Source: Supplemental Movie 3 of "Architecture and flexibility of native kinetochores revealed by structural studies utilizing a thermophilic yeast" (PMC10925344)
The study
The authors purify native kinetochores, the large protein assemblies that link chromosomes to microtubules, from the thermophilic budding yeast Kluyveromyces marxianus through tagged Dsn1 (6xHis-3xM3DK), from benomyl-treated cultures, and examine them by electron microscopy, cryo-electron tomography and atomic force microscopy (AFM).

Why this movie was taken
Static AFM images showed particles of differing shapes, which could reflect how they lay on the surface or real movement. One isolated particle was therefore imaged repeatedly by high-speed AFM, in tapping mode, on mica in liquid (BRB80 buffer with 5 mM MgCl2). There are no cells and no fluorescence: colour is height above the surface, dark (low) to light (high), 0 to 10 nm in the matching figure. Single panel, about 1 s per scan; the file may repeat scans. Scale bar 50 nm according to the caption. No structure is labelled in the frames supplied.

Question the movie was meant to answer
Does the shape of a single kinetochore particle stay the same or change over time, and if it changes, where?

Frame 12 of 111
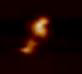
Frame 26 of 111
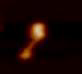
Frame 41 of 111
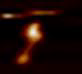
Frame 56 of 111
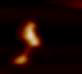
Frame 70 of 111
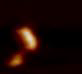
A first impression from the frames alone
The hub's bend changes sides and mostly stays changed. Frames: from 12 to 57 the hub's cleft or arc opens on the side away from the linker and outlying domain. It straightens at 60-63. By 66-70 the far end leans the other way, and from about 78 to 110 the concave face is mostly on the linker side. The deep original cleft is not seen again. Inference: either a joint inside the hub bends both ways, or the hub rolled about its long axis and then adhered by another face. A persistent change after a long dwell looks like a switch between two states more than free wobble. The notes record the reversal, but not that the two senses largely divide the movie into an early and a late period.

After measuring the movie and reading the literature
Kinetochore's bent head lengthens, then straightens; rarely reverses
In one purified yeast kinetochore scanned repeatedly, the notched, bent head lengthened by about 40% part-way through the recording and then straightened without folding back before the recording ended, but it bowed clearly to the opposite side in only 3 of the last 25 scans.

The particle has a bright head joined by a thin linker to a smaller outlying domain. The first reader saw the head's bend change sides about half-way and mostly stay changed. The lasting change is real in this one particle; the change of side mostly is not. From frame 60 on, only 3 of 25 scans bow clearly the other way at every brightness threshold, and 2 of 25 still bow the original way.

The file holds 53 distinct scans. In 17 of 17 usable scans from frame 9 to 45 the head is a short kidney notched away from the linker, bowed by 1.7 px over 15 px of length. It lengthens within one scan at frame 47, reaches about 22 px by frame 58 still bowed, and loses the bow around frame 60. In the last 17 scans the mean bow is zero; mirrored early scans give -1.7 px, so a full reversal would have been detected. Scaling the threshold to each scan gives the same answer, and no scan from frame 47 on is as short as any from 9-45. The apparent late hollow on the linker side is strongest at low brightness and comes largely from a broad far lobe with haze.

There are therefore two length states in one recording, not two opposite bends. Rigid rolling is disfavoured because end-to-end length rises without extra height at the step, although partial late tilting is not excluded. A tip change is disfavoured because the outlying domain keeps its size.

Several results limit the claim. The first scans are unstable and include an unbowed, possibly longer shape, and frame 26 is briefly unbowed while short, so this is not a clean one-way transition. In the only comparable second movie the head does not stay lengthened and does not change sides (0 of 1). The cause is untested: streaks at frames 41-44 precede the step, and high-speed tips can break strong bonds.

The paper already states that the brush head is dynamic, and Figure 6H plots this particle going from notched to straight. Figure 7 and Supplemental Figure 3 add no bend reversal. Bent and open Ndc80 complexes are known from single-molecule work; linking them to this event would be speculation. What is left is a small quantification of one event in one particle. Several particles at several tip forces, with one lobe marked, would decide its meaning.

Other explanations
1) Rigid roll onto another face (about 10%). Against: a rolled rigid arc keeps its end-to-end length, but this rises about 40%; mid-hub brightness does not rise at the length step (196, 191, 201 for f9-45, f47-58, f60-75). Against dismissing it: late far-lobe brightness rises (185 to 234) and the near lobe narrows, so partial late tilting is not excluded; no face marker exists.
2) True bistable joint with opposite bends (about 5%). For: 3 of 25 clear opposite scans, and 10/10 weakly negative at f91-110 at the lowest threshold. Against: late mean zero, sign depends on threshold, no negative group, 2 of 25 clear scans of the original sense.
3) Flattening or prying by tip or mica as the CAUSE of the opening (about 45%; compatible with the best reading). For: no return in 31 scans under continuous scanning; streaks at f41-44 immediately before the step; HS-AFM tips can disrupt streptavidin-biotin (PMC7496922). Against: nothing direct; no force series.
4) Imaging artefact. Drift is smooth and shared by both domains; a tip change is disfavoured. About 10% for the lengthening; likely contributor to the late left concavity, whose haze has sharp horizontal upper edges.

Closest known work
Nearest: PMC10925344 (source, opened) and PMC11387133 (published version, opened at keyword passages). Same: brush-head dynamics reported, notched-to-straight plotted for this particle. Left as new: only the numbers - lengthening about 40%, lengthening before loss of bow, no return in 31 scans, and little true reversal - for one particle.
PMC6516834 (opened at passages): single Ndc80 complexes fluctuate between tightly bent and open by FRET; MIND opposes the tight bend. Same theme of bent and open outer-kinetochore parts; differs as a subcomplex, dynamic and reversible, not whole-particle AFM.
PMC4785793 (opened at passages): HS-AFM of condensin Smc2-Smc4 dimers with interconverting shapes. Same kind of result, other complex, interconverting.
PMC7496922 (opened at passages): HS-AFM tip disrupts strong bonds; supports the tip-driven cause.
PMC10511241 (abstract only): HS-AFM of CENP-A nucleosomes; different object.

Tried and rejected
Third-based bend angle and quadratic curvature at four thresholds: same conclusion, late sign threshold-dependent. Ridge, centroid, mid-line and edge sagittas: early both edges bow the same way on average, late both near 0. Mixture and step fits: no negative-curvature group. Tip change, shared drift, repeated frames: do not explain the length step. My earlier statement that the second particle supports opening was withdrawn: its head does not stay lengthened. nm heights not attempted (colour display, some late saturation). First segmentation failed on dim f3; f3 was later measured with a relative threshold, but its length depends strongly on that threshold.

